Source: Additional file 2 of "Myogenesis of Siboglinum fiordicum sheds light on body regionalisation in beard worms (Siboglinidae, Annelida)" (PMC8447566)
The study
The authors follow the development of muscles and internal septa in larvae of the frenulate beard worm Siboglinum fiordicum, using confocal microscopy of stained muscle, electron microscopy and videos of live larvae. Adults were collected at 18–35 m depth in a Norwegian strait, and trochophores and metatrochophores were taken out of the mothers' tubes in the lab.

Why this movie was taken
It is one of a series recording live behaviour at successive larval stages, to be compared with the anatomy. This one shows early metatrochophores, a stage up to about 500 µm long that carries bands of cilia. The larvae are alive and untreated, with no stain or fluorescent marker, so colours are natural. It is a single view filmed with an iPhone 6S on a stereomicroscope; a printed label names the stage and a type of movement. The grainy background is not described for this movie. No scale bar, clock or frame interval is given, and playback speed is not stated.

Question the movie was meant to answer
How do larvae of this stage move, and does their body shape change as they do so?

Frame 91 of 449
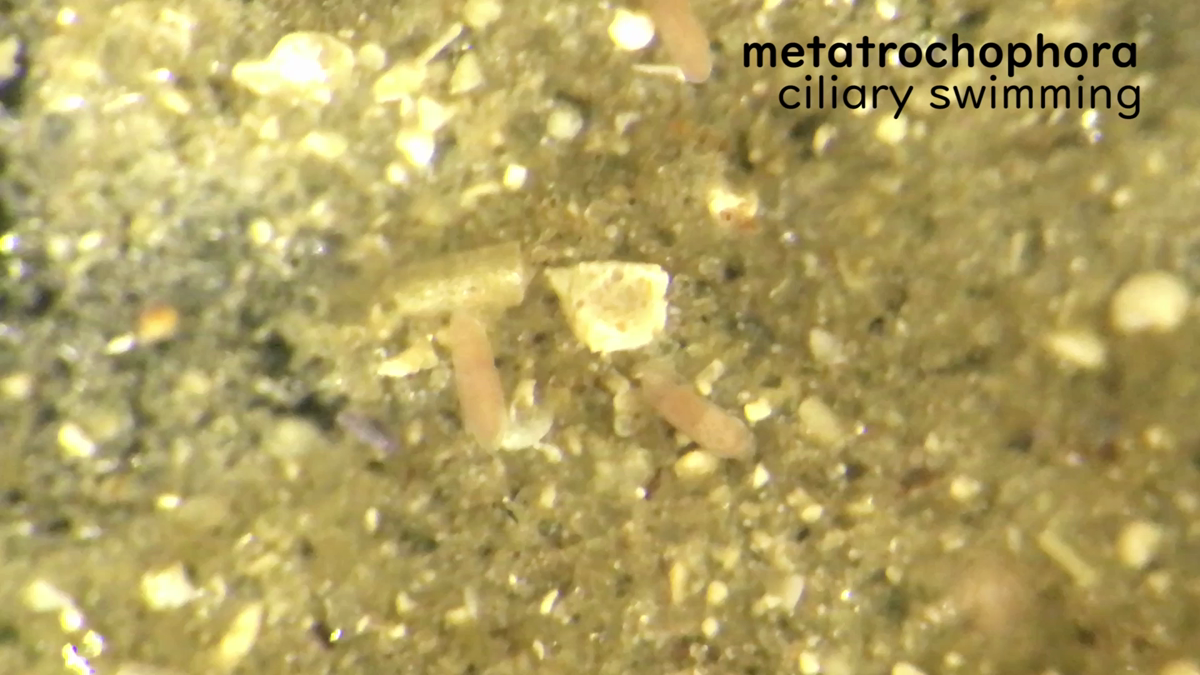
These are early metatrochophores of a beard worm, brooded in the mother's tube and taken out for filming. At least three lie over what looks like sediment with shell fragments, and a blurred pinkish patch farther off may be a fourth above the focal plane. In later, competent larvae of this species the gut cells are packed with maternal yolk and the gut is not used for feeding (PMC9613708), which probably explains the opaque, pinkish core of these trunks; the paler rim and ends would be thinner, less yolky tissue. Those later larvae carry an anterior ring of cilia (prototroch), a second ring farther back (mesotroch) and a ventral ciliated band (neurotroch), and similar bands are likely here. Many small cilia beating in coordinated waves push water backward, so the body can glide without changing shape. Longitudinal and circular muscles, developing beneath the epidermis, could instead bend, shorten or lengthen it. The movie asks which of these moves the larva: displacement with a constant outline would point to cilia, while bending or changes in length would reveal muscle.

Right now the two central larvae are nearly straight, smooth, blunt-ended rods, with no bend or strong local constriction, so neither shows obvious muscular shortening or curling. They point in different directions. The cilia are too fine to resolve here, and a single frame cannot show whether these animals are swimming or resting, or which end leads; the printed label alone names the movement as ciliary swimming.

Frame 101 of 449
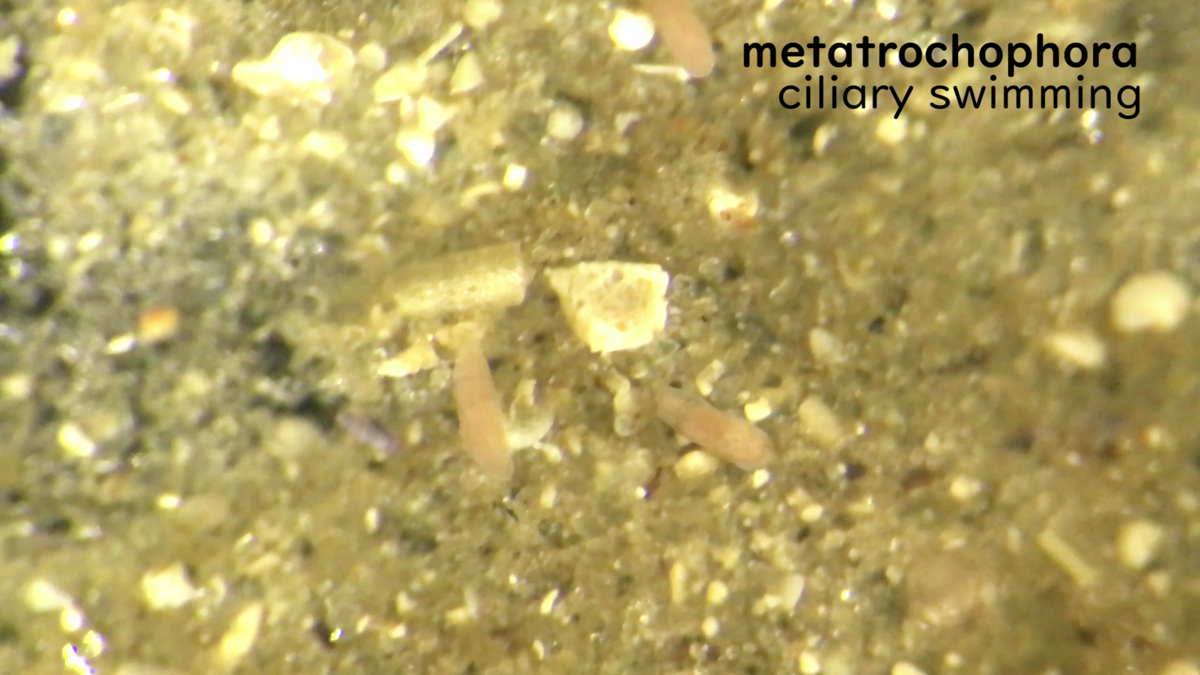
The two central larvae are gliding forward, each along its own long axis and with one end leading, which fits cilia pushing water backward along the body. Against sediment grains that stay put, the larva beside the tube-like fragment advances by roughly a fifth to a quarter of its body length and draws away from that fragment, while its neighbour covers somewhat less. Their advance is gradual, with no lunge or pause that would suggest a cycle of muscular shortening and stretching. They travel on different headings, the third, at the edge of the view, shifts only slightly the other way, and the blurred patch drifts by more than a quarter of a body length nearly opposite to the second larva. A shared water current is therefore unlikely to be carrying them, and the patch is more likely a fourth larva swimming above the focal plane, though drifting debris remains possible.

Both trunks stay nearly straight and close to their original length. The first larva's trailing end now looks narrower and paler; it may have rolled or tilted, though a mild muscular change cannot be excluded. The leading ends are probably anterior, but no head structure confirms this, and the beating cilia remain unresolved.

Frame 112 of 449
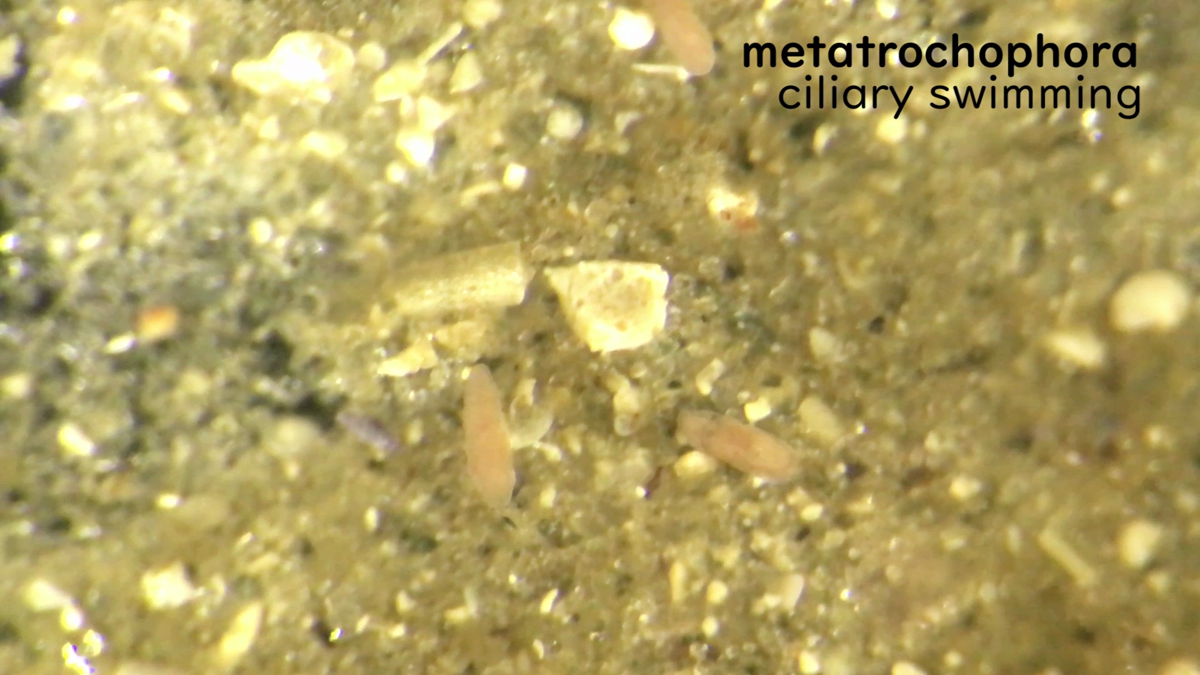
The two central larvae keep gliding head-on along their own axes, and both ends of each body advance together, as expected when cilia spread over the surface push water backward. Each moves by roughly a fifth of its length, so the second larva now nearly matches its neighbour. A muscular crawl would instead move one end ahead and then pull up the other, and neither trunk shows that alternation or any clear shortening.

The first larva's trailing end, now clear of the debris by the tube fragment, looks blunter and more fully rounded, which makes overlap with that debris or a tilt a better explanation of its earlier narrow look than muscle contraction. The opaque core of the second larva also changes its apparent pattern, perhaps because the animal is rolling slightly. Both headings swing by only a few degrees without the body bending, possibly through uneven ciliary thrust. The third larva hardly moves.

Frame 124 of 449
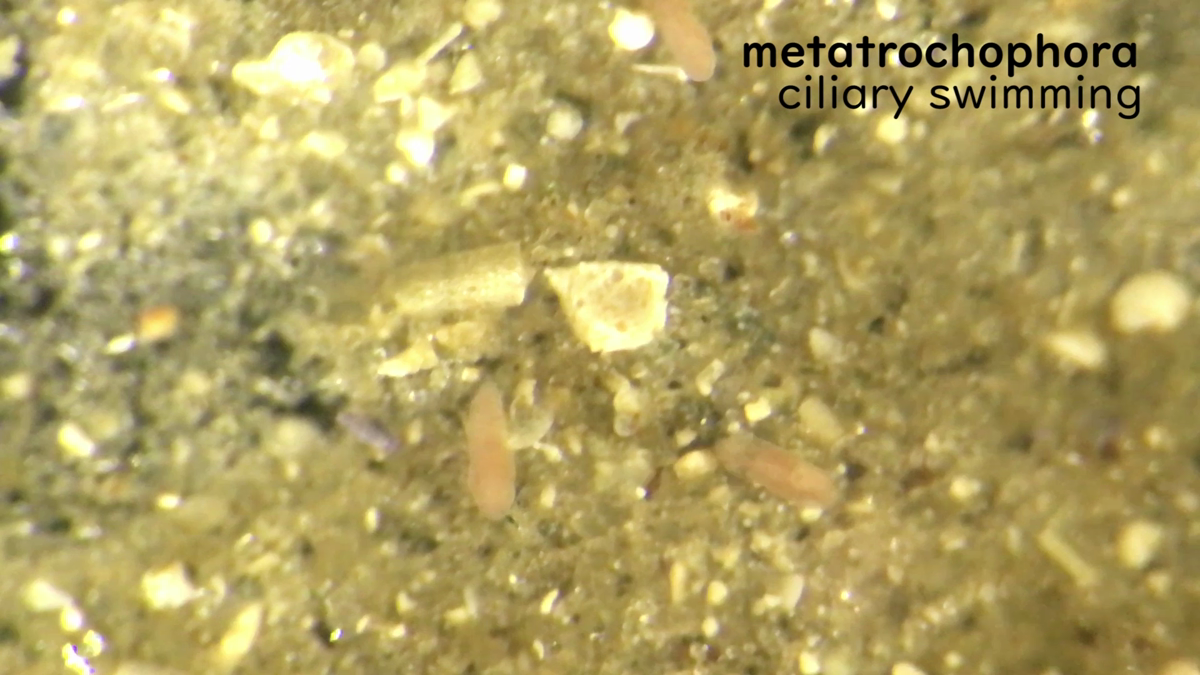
The two central larvae now travel at different speeds, as expected if each larva's own cilia set its pace. The second glides steadily forward by about a third of its body length, faster than before, while the one near the tube-like fragment slows to roughly a tenth. In other annelid larvae, such as *Platynereis*, nerves can change or stop ciliary beating. Similar control is possible here, but drag from the sediment or an uneven water layer near the bottom could also slow a larva whose cilia beat unchanged.

Neither trunk shortens, stretches or bends measurably, and the second larva's two ends keep advancing together, so muscle contributes little visible propulsion even at the higher speed. Its darker core streak and paler patches change as it travels, supporting slow rolling around the long axis, though tilt or uneven lighting remains possible. The slower larva turns by a few degrees as a rigid rod. The third edges slightly farther into view.

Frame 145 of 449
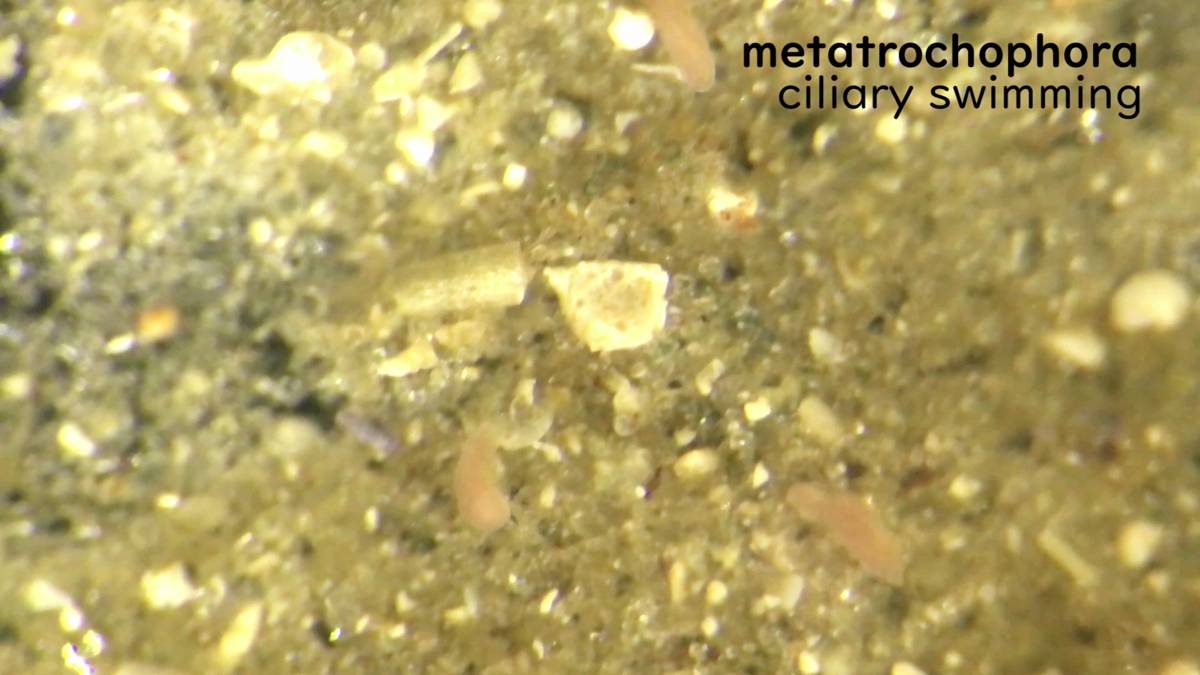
The two central larvae now behave differently: one keeps gliding, apparently on its cilia, while the other nearly stalls and changes shape. The second larva advances by about 70% of a body length. Its path veers by 15–20 degrees, and the front turns first while the narrow rear still lies nearer the old heading, so the trunk forms a shallow arc. Longitudinal muscles contracting more on one side probably make this bend and help to steer it, while uneven ciliary thrust may contribute.

In the larva near the tube-like fragment, the trailing end keeps closing on a leading end that hardly advances. Its visible length falls gradually by about a fifth, and by roughly a sixth even when followed along its midline, so curvature alone does not explain the loss. Late in the interval the trunk becomes clearly curved. One-sided contraction of longitudinal muscle could bend and shorten it, but a shortened body of constant volume should widen, whereas this one grows slightly narrower. Its front also comes to look like a round, pale cap, as if tipped out of the viewing plane. Tilt therefore probably accounts for part of the shortening. The rigid outline noted earlier no longer holds for this animal, though the change brings little forward travel. The third larva only edges farther into view.

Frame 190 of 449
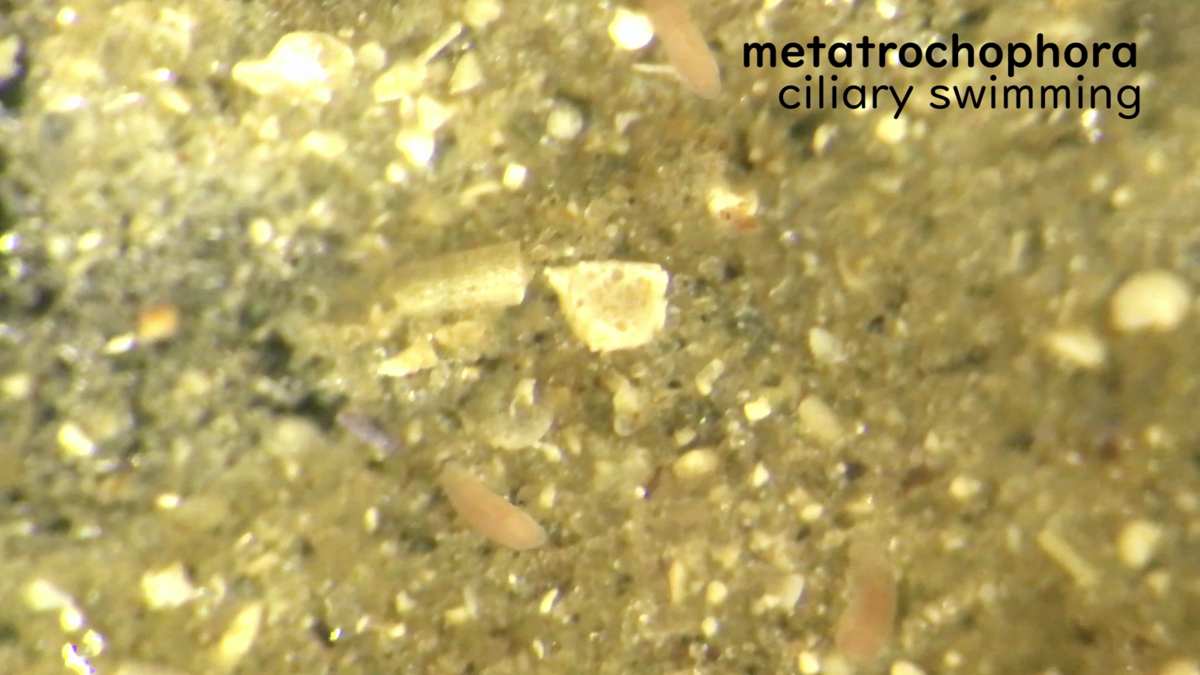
Both central larvae turn by bending, in opposite senses, and in each the front swings first. The second larva's leading half swings while its narrow, pale trailing part still lies along the old heading, so the trunk becomes an arc. The rear then follows and the body largely straightens, about 55–60 degrees off its earlier course and roughly half a body length on. The larva near the tube-like fragment bends even more: by about frames 151–160 its front points some 75 degrees away from its rear, making an L-shaped trunk while its centre drifts only a quarter of a body length. Its rear then swings round and the trunk nearly straightens, about 50 degrees off its old heading.

Longitudinal muscles contracting on one side would form such bends, with cilia still supplying thrust: each turn is a single sweep without repeated undulation. In *Platynereis*, larvae likewise seem to turn by contracting longitudinal muscles while swimming with cilia (PMC4059887). The opposite turns argue against a shared current.

The second larva's shorter final outline may be contraction, or the blurred rear tilting out of focus. The other larva is shortest while most bent, then regains part of its lost length as it straightens. That fits muscle relaxation or a return from tilt; it does not widen while short, which leaves tilt open. The third larva barely advances.

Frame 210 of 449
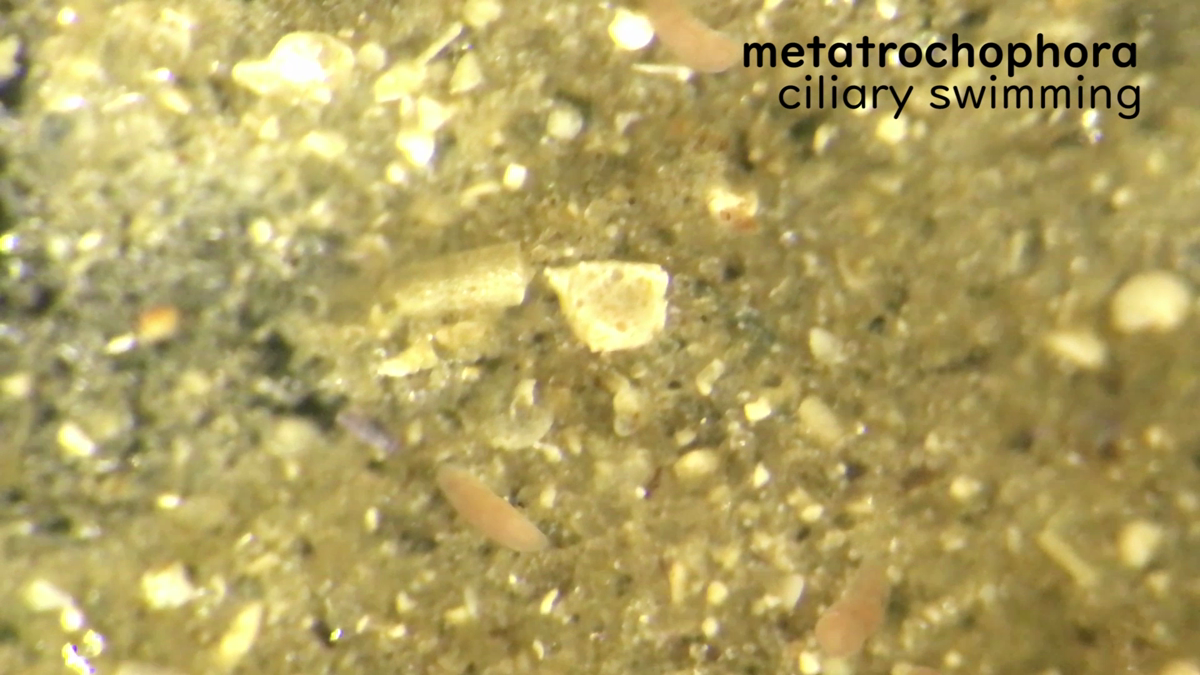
All three larvae are now reorienting more than travelling, so cilia are giving them little net displacement. The second larva pivots gradually by roughly 25–30 degrees: its broader leading end swings one way while its narrow rear shifts the other, and its centre moves only about a tenth of a body length. That near-rigid rotation without a new strong arc fits unequal ciliary thrust on its two sides, though a slight bend by longitudinal muscle could contribute. So this animal may turn in more than one way.

The larva near the tube-like fragment stays in place but straightens further, ending slightly longer and slimmer, with one end tapering. This probably continues its recovery from the bend, through muscle relaxation or a return from tilt.

The third larva, until now almost straight, bends. In the last 15 frames or so the outer half of its visible body swings by about 30 degrees, while the part nearest the edge of view keeps its direction. A rigid pivot would turn both parts together, so one-sided contraction of longitudinal muscle is the better explanation, although its hidden rear limits the reading. Close to the second larva, another pinkish body just enters at the opposite edge, possibly one more larva.

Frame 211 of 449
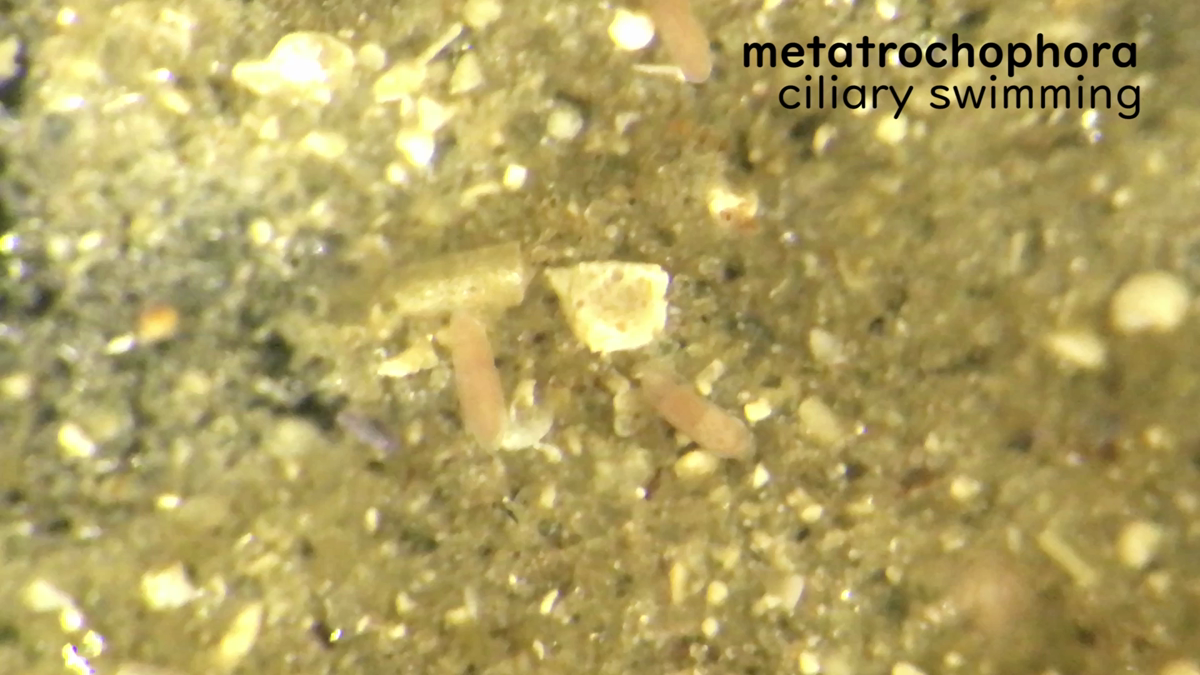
These positions cannot be read as behaviour: no cilia or muscle could carry the larvae this far in one frame. The two central larvae appear roughly one and two body lengths from where they were, with new orientations, whereas their fastest glide took many frames to cover half a length. The sediment grains have not moved, so this is almost certainly an edit to another moment in the same field. One larva again lies against the tube-like fragment and the other points away from the shell piece, much as the earlier run was described, so this may be a replay. If so, what follows would not be independent evidence.

Both trunks are nearly straight, without the arc or shortening seen before, but the cut hides how they got there, so no muscle relaxation can be inferred. The right-hand larva has a pale, translucent tip and a paler section next to its denser trunk, perhaps reflecting less yolk there.

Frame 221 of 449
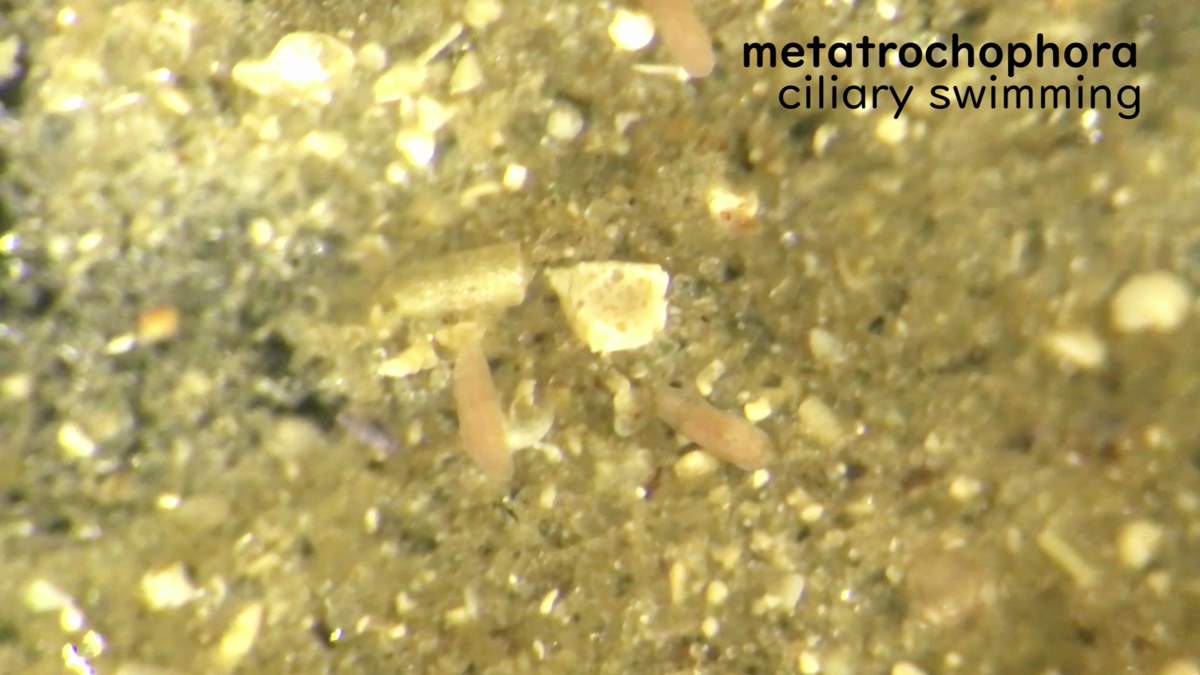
Both central larvae glide head-on again, probably on their cilia: the one by the tube-like fragment advances about a quarter of its body length and clears the fragment, the other about a sixth. Each larva's two ends advance gradually together, with no cycle of muscular shortening and stretching.

The distances, the third larva's slight opposite shift and the first larva's narrow, pale rear closely repeat the opening glide described earlier. This makes a replay of the same swim very likely, so it should not be counted as a second bout.

In the second larva, the contrast between its paler and denser regions changes along the trunk and a tapered, translucent rear shows more clearly, while its length hardly changes. Slow rolling, presenting another side of the yolky core, would explain this, though tilt or lighting could contribute.

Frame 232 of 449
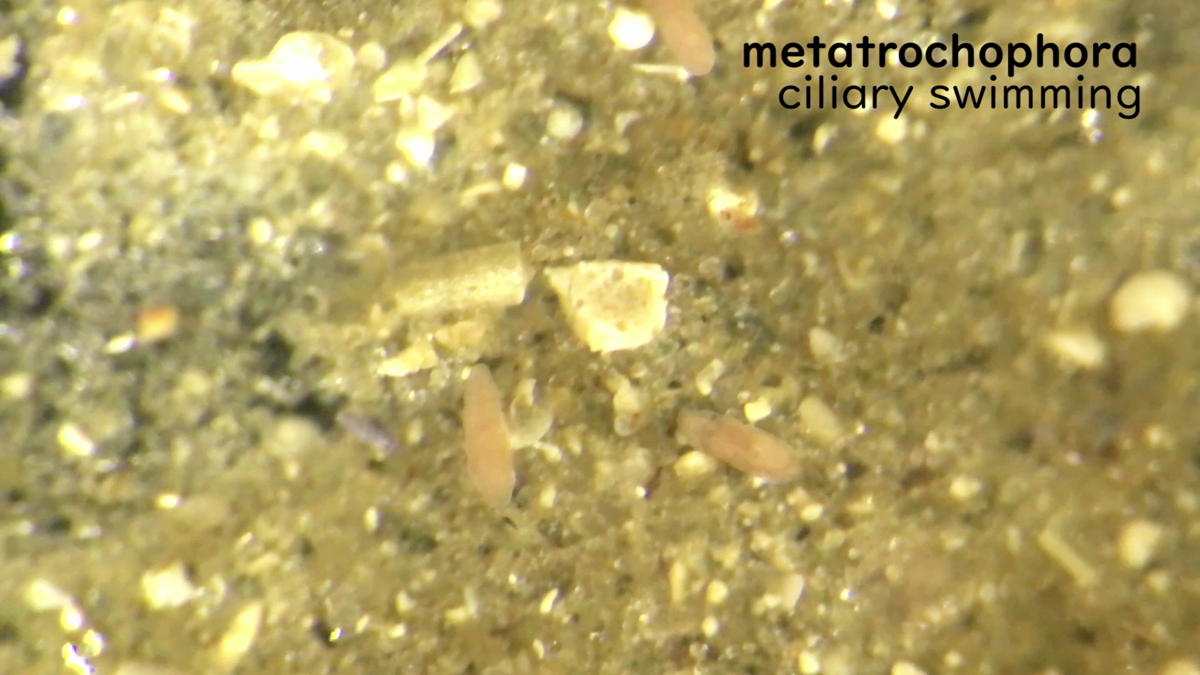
Cilia probably still drive both central larvae, but their speeds begin to diverge within this stretch. The second larva glides on steadily, its two ends advancing together by about a fifth of a body length. The larva near the tube-like fragment covers about a sixth, most of it early, and then barely moves, so its slowing starts here. Reduced ciliary beating or drag against the sediment could explain this, and the unresolved cilia cannot decide between them.

Each larva also turns by roughly five to eight degrees without visible bending, as unequal ciliary thrust on its two sides could produce. The first larva's narrow rear looks rounder once clear of debris, so its slight apparent shortening is weak evidence for muscle contraction. The second larva's core pattern shifts again, consistent with slow rolling.

Distances, turns and the rounding rear all match the original run at the same spacing, which strengthens the replay reading; this is not a second bout.

